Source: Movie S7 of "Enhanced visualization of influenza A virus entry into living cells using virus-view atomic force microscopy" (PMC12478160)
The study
The authors combine low-force atomic force microscopy (AFM) with confocal microscopy to film influenza A virus on living MDCK (canine kidney) cells, following virus movement, clathrin and cell-surface shape.

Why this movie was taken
To follow a single virion over several minutes by fluorescence and surface topography together. The cells stably express CLCa-EGFP (clathrin light chain a, green) and were inoculated with Alexa Fluor 594-labelled influenza A/WSN (H1N1) (IAV-AF594, magenta), about 200 particles per cell, at 37 °C; no drug is mentioned. Left: merged fluorescence, 6.0 × 8.6 µm. Middle: AFM (brighter is higher; height range 400 nm). Right: AFM merged with fluorescence; both 6.0 × 4.5 µm. The two right-hand panels are blank in the last frame. The yellow arrowhead marks the tracked virion's shape in AFM. The line is the authors' full track, already drawn in the first frame; orange and gray are two parts they classified separately. Frames are 5 s apart; the clock runs from -230 to 185 s, with zero chosen by the authors. Scale bar 1000 nm.

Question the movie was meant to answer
How does the tracked virion move over time, and how do its fluorescence, its AFM signal and the clathrin signal relate?

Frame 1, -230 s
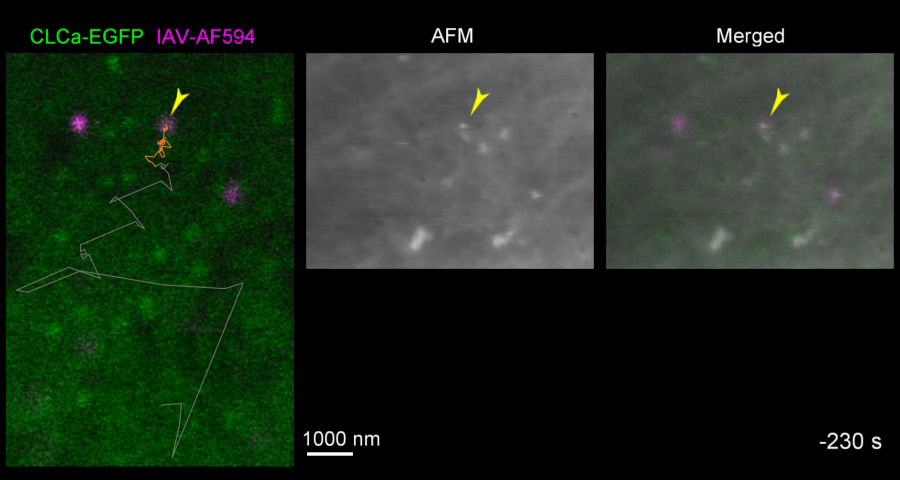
An influenza virion is sitting on the apical surface of a living MDCK cell, still outside and probably held by many weak bonds between its haemagglutinin and sialic acids on the cell's glycoproteins and glycolipids. In other studies, neuraminidase cuts these sialic acids, so bonds break and re-form and the virion can creep or roll. Clathrin may then assemble beneath it, and dynamin pinches off the coated vesicle; influenza can also enter without clathrin. AFM senses only what protrudes from the surface, whereas AF594 reports the virus above or below the membrane, so a bump lost while fluorescence persists would suggest uptake.

The tracked virion's AF594 spot coincides with a small raised bump, which supports an exposed particle. CLCa-EGFP forms faint scattered patches, presumably coated pits or vesicles, but none stands out under this virion. A neighbouring labelled virion also matches a bump, while the brightest one has no clear relief and may already be inside. The larger unlabelled elevations are probably the cell's own protrusions. The authors' pre-drawn track has a compact, short-stepped part starting near the virion and a far-ranging part with long steps, so the question is what state of the virus each represents.

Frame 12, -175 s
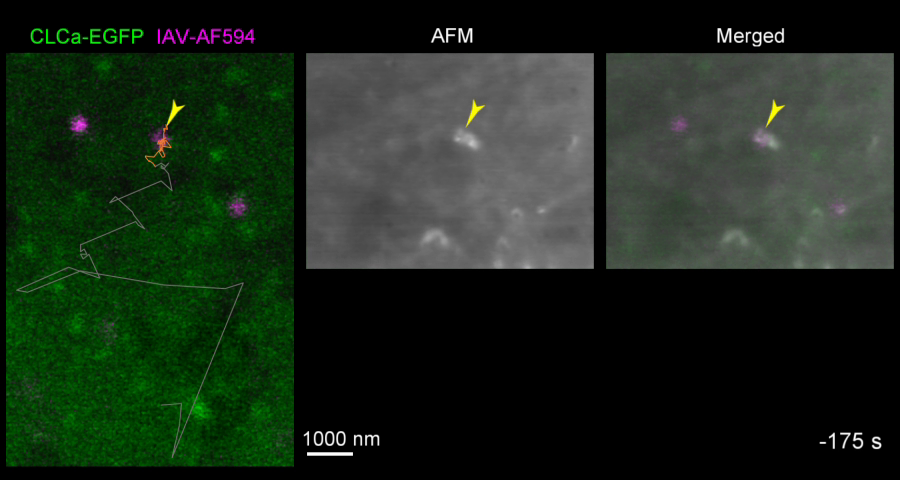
The virion is still outside the cell and creeping over its surface: its AF594 spot and raised bump shift together by roughly 0.3 µm in 55 s, along the compact part of the track. Short steps like these fit haemagglutinin bonds breaking and re-forming, although flow of the membrane or actin beneath could also carry the particle. The neighbouring exposed virion also wanders with its bump, while the brightest one, still without clear relief, stays put. That argues against whole-field drift and is consistent with that particle being inside or tightly held.

The apical surface is active too. Separate elevations beside the tracked virion become taller and, from about -185 s, join its bump into one broader relief, while larger protrusions elsewhere change shape. These are probably actin-driven microvilli or small ruffles; whether the virus provokes the nearby one cannot be told. CLCa-EGFP is faintly raised at the virion until about -195 s and back at background by -175 s. A weak coat may have come and gone, or a passing patch may have overlapped it; no strong patch builds, so clathrin-mediated uptake is not yet evident.

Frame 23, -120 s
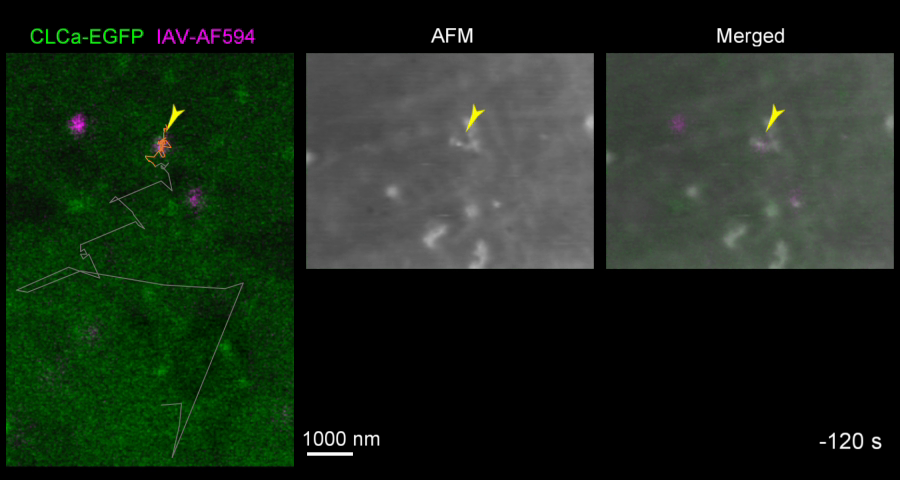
A clathrin coat probably gathers at the tracked virion while it is still outside the cell. CLCa-EGFP rises at its AF594 spot from about -160 s, peaks at -130 s and remains, weaker, at -120 s. It stays within about 0.15 µm of the virion for some 40 s, which makes a chance overlap with a passing patch unlikely. Yet the virion stays within the compact part of the track over a bump that still protrudes, so the coat has not produced visible uptake; it could be an early pit, or one that will abort.

Over the same period the adjoining relief swells, changes shape, then by -120 s breaks into lower, smaller pieces. This suggests a short-lived protrusion, probably actin-driven, remodelling beside the virion rather than engulfing it.

The neighbouring virion, by contrast, jumps about 0.8 µm between -155 and -150 s, then slows, and its bump is found with it again at -145 s. A long step is therefore possible for an exposed virion, probably when few bonds hold it; influenza also makes sudden glides on receptor-coated glass (PMC5366856). A nudge from the AFM tip cannot be excluded. New unlabelled protrusions also rise nearby by -120 s.

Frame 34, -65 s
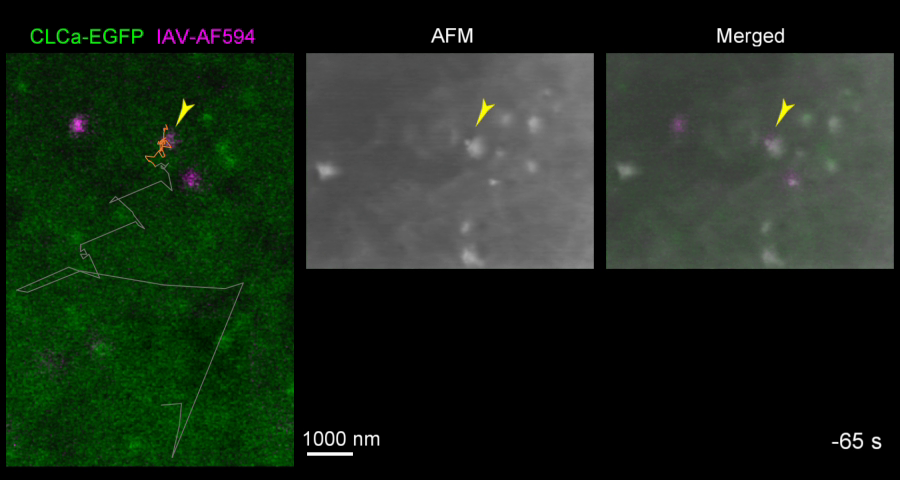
The tracked virion loses its clathrin without being taken up. CLCa-EGFP is still on it, weakening, at -115 to -110 s and has left it by -105 s, when the virion shifts slightly; the coat lasted about 50 s in all. The pit may have aborted, or the virion may have slipped off it. CLCa-EGFP then lies to one side and is strongest at -80 s, over a separate swelling some 0.4-0.5 µm away, which could be the same clathrin site or another one.

The virion stays confined and probably outside, its faint AF594 spot shuffling only about 0.2-0.3 µm within the compact track. Its adjoining relief is tall at -110 s, nearly flat by -90 to -85 s, then rises again and by -65 s abuts the virion's bump, probably through actin assembling and disassembling beneath the membrane. Because a small bump stays beside the spot, the dip is not evidence of uptake; some flattening may be scan-line tracking error.

The neighbouring virion creeps about 0.4 µm toward the tracked one, its small bump moving with it, so it too remains exposed. The brightest particle again stays put without relief.

By -65 s several new elevations have risen nearby, and some roughly coincide with CLCa-EGFP patches. In other AFM work, membrane swells over clathrin pits as they close (PMC5953504), so these may be virus-free endocytic sites, although chance overlap is possible.

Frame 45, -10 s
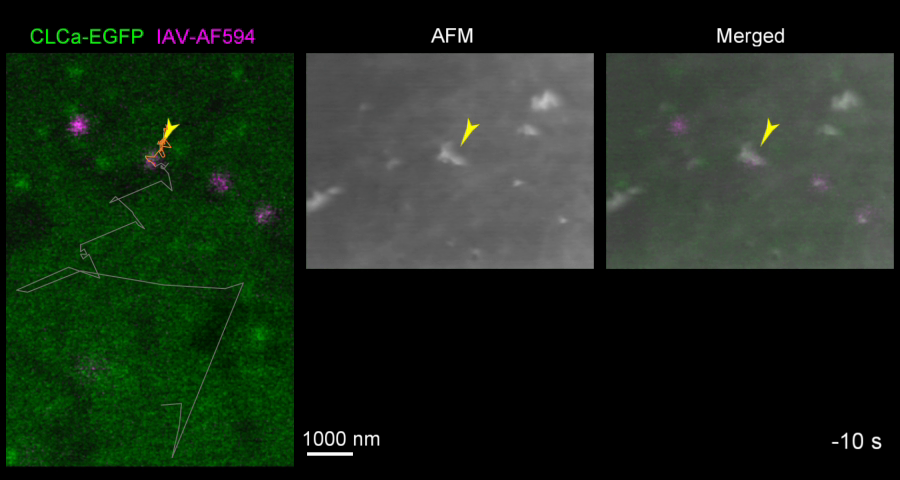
The tracked virion is still exposed, but now travels further: it creeps about 0.6 µm to the far end of the compact track by -30 s, then lingers there, close to where the long-step part begins. Its haemagglutinin bonds probably still turn over one step at a time.

The membrane around it remodels again. The shared relief shrinks to small pieces at -45 s, swells into a broad mound over the AF594 spot by -30 s, is crescent-shaped at -20 s, and is lower and angular at -10 s. The authors' 3D rendering of this same patch (Movie S6) places the virion against the flank of this swelling. An actin-driven fold could be partly cupping it, though a similar swelling earlier came to nothing. CLCa-EGFP is only faintly raised at the virion at about -40 to -35 s and again from -20 s, so a second coat may be starting, but no strong patch has built yet.

The neighbouring virion barely moves until -30 s, then steps away with its bump. Another labelled particle has appeared by -60 s, shows a small bump and stays.

Two small elevations that overlapped CLCa-EGFP at -65 s have gone with their patches by -55 s, which modestly supports virus-free pits closing.

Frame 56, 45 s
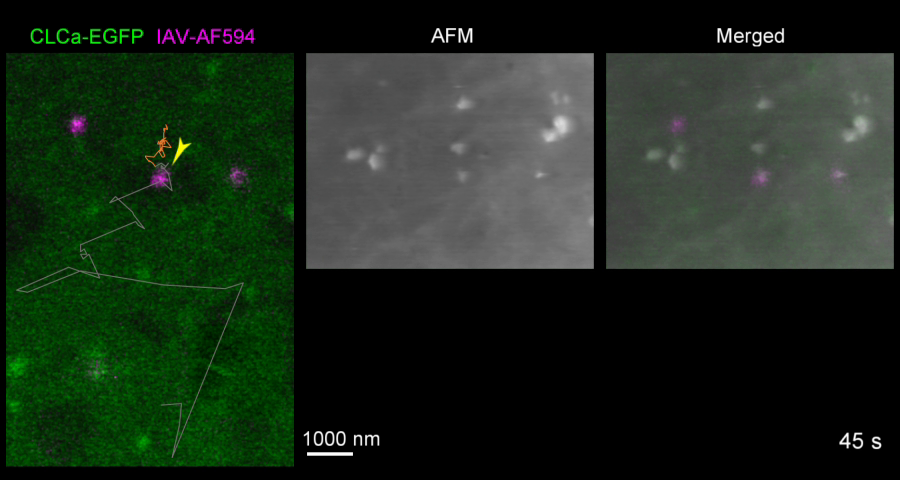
The tracked virion is probably taken up at about 0 s, with clathrin at the site. CLCa-EGFP, faint before, becomes a distinct patch on the virion at 0 s and is gone from it by 5 s. In the same scan the virion's own AFM shape disappears beneath the swelling: the authors last mark it at -5 s, and their 3D Movie S6 presents this as the moment of internalization. Its AF594 brightens by about a third from 0-5 s and keeps that gain, while the other two labelled particles hold steady, as if the virus had moved below the surface, closer to the focal plane. In COS-7 cells an actin-driven swelling often caps a closing clathrin pit, though clathrin then lingers 20-30 s (PMC5953504); here it leaves sooner, and its clear peak is one frame. AF594 remains, so the loss is not simply focus and may be uncoating. A separate patch beside the virion at 10 s was already there before 0 s.

The fold thins by 10 s, begins to part by 20 s and is two small bumps by 35 s. The virion lingers at the start of the long-step part of its track until 30 s, then moves about 0.3 µm in each of the next three intervals. At 40 s no relief lies under it; at 45 s it overlaps the lower bump again, so that bump may be membrane rather than virus.

The neighbouring virion again moves with its bump, about 0.4 µm, so it remains exposed. Elsewhere a ridge splits into compact bumps, probably through actin remodelling.

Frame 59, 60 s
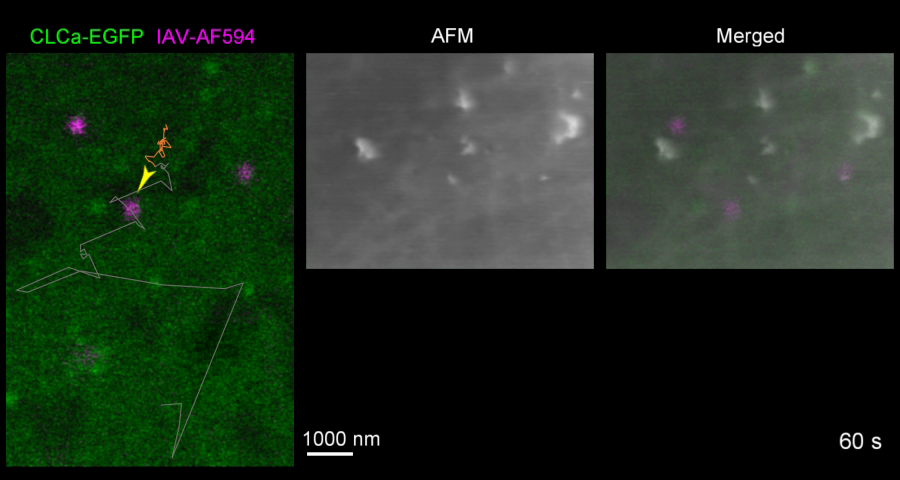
The tracked virion now behaves as cargo inside the cell. Between 45 and 50 s its AF594 spot jumps about 1.1 µm, moves little until 55 s, then turns and moves about 0.5 µm by 60 s, while the small bump it overlapped stays behind. That bump was therefore probably cell membrane, not the virion, and no relief accompanies the spot in three successive scans, although the neighbour's bump is still detected. Fluorescence without topography fits a virus in an endosome beneath the membrane, in line with uptake at about 0 s. The jump-and-pause motion would suit motor-driven transport; in other studies influenza endosomes first move slowly in cortical actin and are then carried by dynein (PMC7020094), but no filaments are labelled here. A loosely bound exposed virion missed by the tip remains possible but less likely, since the neighbour once jumped too and its bump was soon found again.

No CLCa-EGFP patch travels with the virion, as expected for a vesicle that shed its coat after the patch seen at 0 s.

The neighbouring virion stays near its small bump, so is probably still exposed. Elsewhere, a new elevation appears at 60 s over an existing CLCa-EGFP patch, possibly a virus-free pit closing.

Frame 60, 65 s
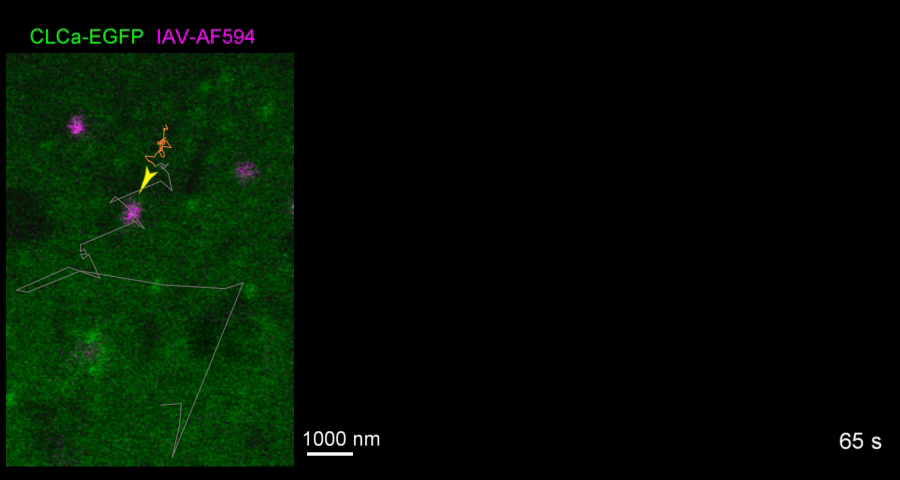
The tracked virion pauses after its jump and turn. Its AF594 spot moves about 0.1 µm in 5 s, no more than the uncertainty in locating it, after covering about 1.1 µm and then 0.5 µm in the two recent moves. Stop-and-go motion still fits an endosome whose motors engage and release, or one briefly tethered to the cytoskeleton, but a bound particle outside could also pause. AFM data end here, so this frame cannot test whether the virion is under the membrane; that inference rests on the loss of its AFM shape with the clathrin patch at about 0 s and on the 50-60 s scans, where the spot had no relief.

CLCa-EGFP still forms no distinct patch on the virion, so nothing suggests a coat now. The brightest particle and the neighbouring virion also stay put. Farther away, outside the area AFM had covered, a diffuse AF594 particle has CLCa-EGFP patches beside it. Such patches have lain over or beside it on and off since about 30 s, changing position between scans. Clathrin may be gathering repeatedly near another virus, but shifting patches are also what chance overlap or passing vesicles would give.

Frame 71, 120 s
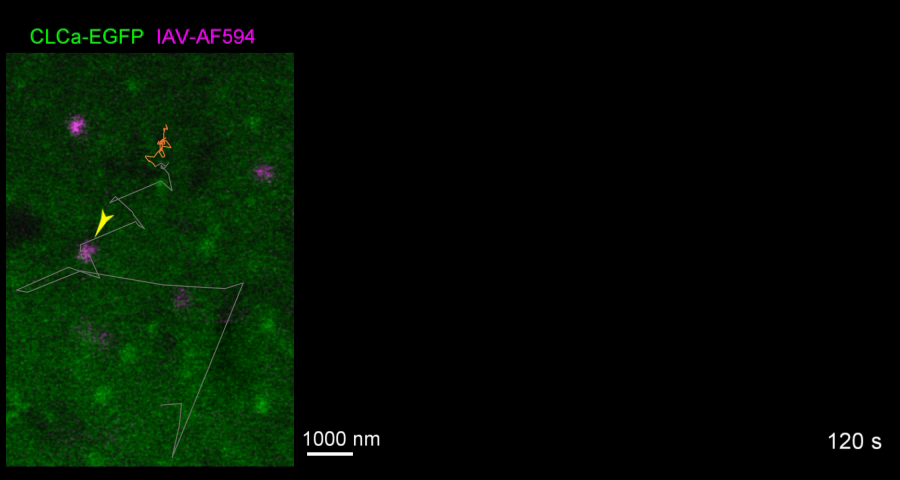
The tracked virion makes another long jump and then settles into a new confined stretch, so its stop-and-go movement continues. Its AF594 spot shifts only about 0.2 µm by 75 s, travels about 1.3 µm by 85 s, then shuffles within roughly 0.2 µm until 120 s. An endosome carried by a motor and then tethered, perhaps in cortical actin or at a filament crossing, would do this. Without AFM, a virion rebinding outside after a hop cannot be ruled out; slow wandering alone does not reveal which side of the membrane it is on.

No lasting CLCa-EGFP patch joins the virion at its new stop. Around the diffuse virus noted earlier, clathrin patches shift and are much weaker by 100-120 s while the AF594 persists, so they were probably passing pits or vesicles, not a stable coat on that virus.

The neighbouring virion moves about 0.3 µm by 85 s and then holds; the brightest particle stays put. Faint AF594 spots appear at changing places before one settles from about 100 s, possibly a single mobile virus or several.

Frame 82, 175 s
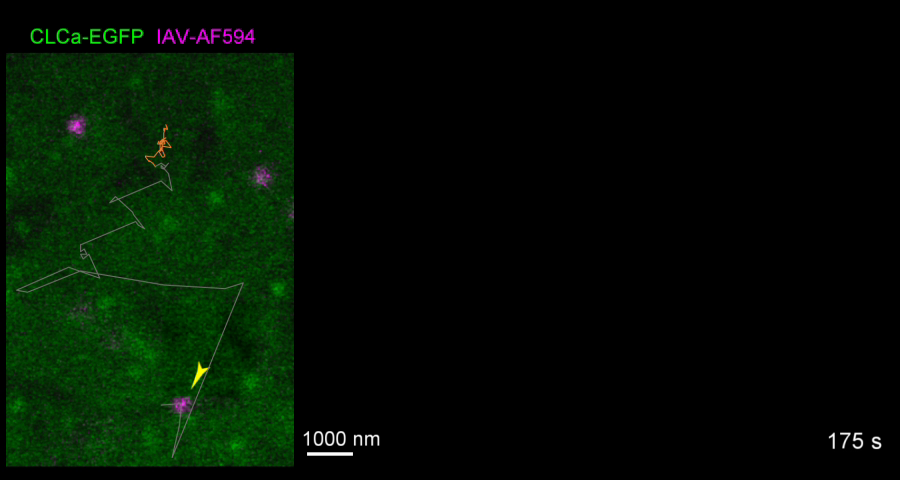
The tracked virion now travels in its longest, fastest runs, which strengthens the case that it is inside an endosome hauled by motors. It leaves its resting place by 125 s, changes direction and covers almost 1.9 µm more by 135 s, turns round by 140 s, then doubles back almost along the same line, covering about 2.8 µm by 150 s and 1.4 µm more by 155 s. After a near-pause and a sharp turn it runs about 4 µm between 160 and 165 s (0.8 µm/s on average), then reverses again and returns about 1.2 µm over the last 10 s, more slowly. Straight runs with two reversals suit opposing dynein and kinesin or switching between microtubules, though neither is labelled and AFM is absent. Its AF594 is dimmer and blurred near the turn, from motion or a change in depth.

No CLCa-EGFP patch travels with it. The neighbouring virion and the brightest particle barely move.

The diffuse AF594 seen earlier is better read as two dim particles, now separating to about 0.9 µm; the faint spot called settled has disappeared by 140 s.

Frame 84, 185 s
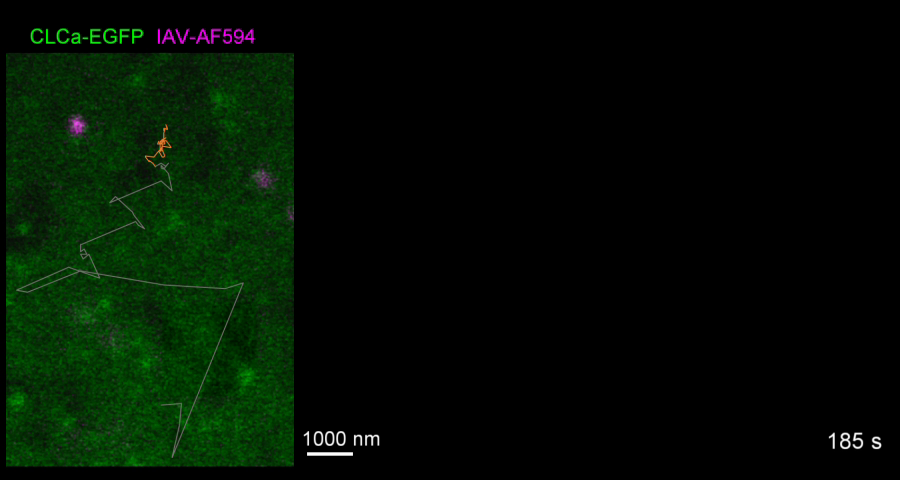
The tracked virion makes one last move of about 0.4 µm by 180 s, then its AF594 spot is gone at 185 s, where the authors' track ends. An endosome carrying it has most likely left the thin optical section, probably deeper into the cell, or run out of the imaged area: the nearest edge was only about 1.3 µm away, well within the reach of its earlier fast run. Release of an exposed virion into the medium would look the same, but fits the earlier signs of uptake poorly. Bleaching is unlikely, because the spot was still bright 5 s before. Its loss is no sign of fusion or uncoating, which this label alone cannot show.

The brightest particle holds its place and intensity, arguing against general signal loss; the neighbouring virion stays but dims, perhaps from a small focus change. No CLCa-EGFP patch joins the tracked virion before it vanishes.

Overall, the movie supports confined creeping on the surface, a first clathrin coat that came and went without uptake, probable clathrin-mediated entry at about 0 s, then fast stop-and-go transport.

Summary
Influenza virions bind sialic acids on the MDCK cell through many weak haemagglutinin contacts. In other studies, neuraminidase lets these turn over, so virions creep until the cell takes them up, with or without clathrin, and motors carry the endosomes. Here, from -230 to about -5 s, the tracked virion stayed confined, with its AF594 spot shifting in short steps over or beside an AFM bump, so it was probably outside. The adjoining membrane repeatedly swelled and flattened, probably through actin. A clathrin coat gathered on it from about -160 s, peaked at -130 s and was gone by -105 s without uptake.

At about 0 s the virion probably entered. CLCa-EGFP peaked on it at 0 s and left by 5 s, its AFM shape vanished under a swelling, and its AF594 brightened by about a third and stayed so. It lingered there until 30 s, moved in 0.3 µm steps, then jumped about 1.1 µm by 50 s, leaving a membrane bump behind. It had no relief of its own from 50 to 60 s, when AFM ended. It then alternated pauses with long runs, turning back after 135 s and again after 165 s and averaging 0.8 µm/s from 160 to 165 s, as expected for motor transport. Its fluorescence vanished at 185 s.

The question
The movie answers this largely. Movement changes from short confined steps (typically under 0.1 µm per 5 s) to long stop-and-go runs from 50 to 180 s, the compact part of the track ending near 0 s. Fluorescence and AFM relief go together before 0 s; the virion's own shape is lost at 0 s, and relief is absent under the spot at 40 s and from 50 to 60 s. Clathrin is on the virion twice: for about 50 s (-160 to -110 s) without uptake, and faintly from about -20 s to a peak at 0 s, when the shape is lost. The authors' 3D Movie S6, which shows this same patch, presents 0 s as internalization. Together these support clathrin-mediated entry, but not beyond doubt: the strong second signal is one frame, it fades sooner than the 20-30 s seen after pit closure in COS-7 cells (PMC5953504), and the swelling hides the pit itself.

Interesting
1. The virion carries a clathrin patch for about 50 s and loses it without entering, then enters with a second one. The first pit may have aborted, or the virion may have slipped off it. The two episodes are clear; the reason is a guess. Film more virions with brighter clathrin and labelled dynamin, and compare coat lifetimes with virus-free pits.

2. The membrane beside the virion swells during both clathrin episodes, and the second swelling covers it at 0 s. This resembles actin-driven capping of clathrin pits (PMC5953504), but it also swells at about -65 to -55 s with little clathrin, and other protrusions rise elsewhere. A causal link has moderate confidence. Label actin, inhibit Arp2/3, and compare virus-free areas.

3. An exposed neighbouring virion jumps about 0.8 µm between -155 and -150 s and has its bump again at -145 s, so long steps alone may not mean internalization. Confidence is moderate, as tip pushing is possible; in the authors' Movie S3 (27 °C), two virions took similar steps with and without AFM, but none this long. Repeat without AFM, with a neuraminidase inhibitor, and with a pH-sensitive dye.

4. The tracked virion nearly retraces its path at 140-150 s and reverses again after 165 s. This suggests one endosome using opposing motors on the same or parallel microtubules. The reversals are clear; the mechanism has moderate confidence. Image labelled microtubules and Rab5, and test nocodazole or dynein inhibition after uptake.

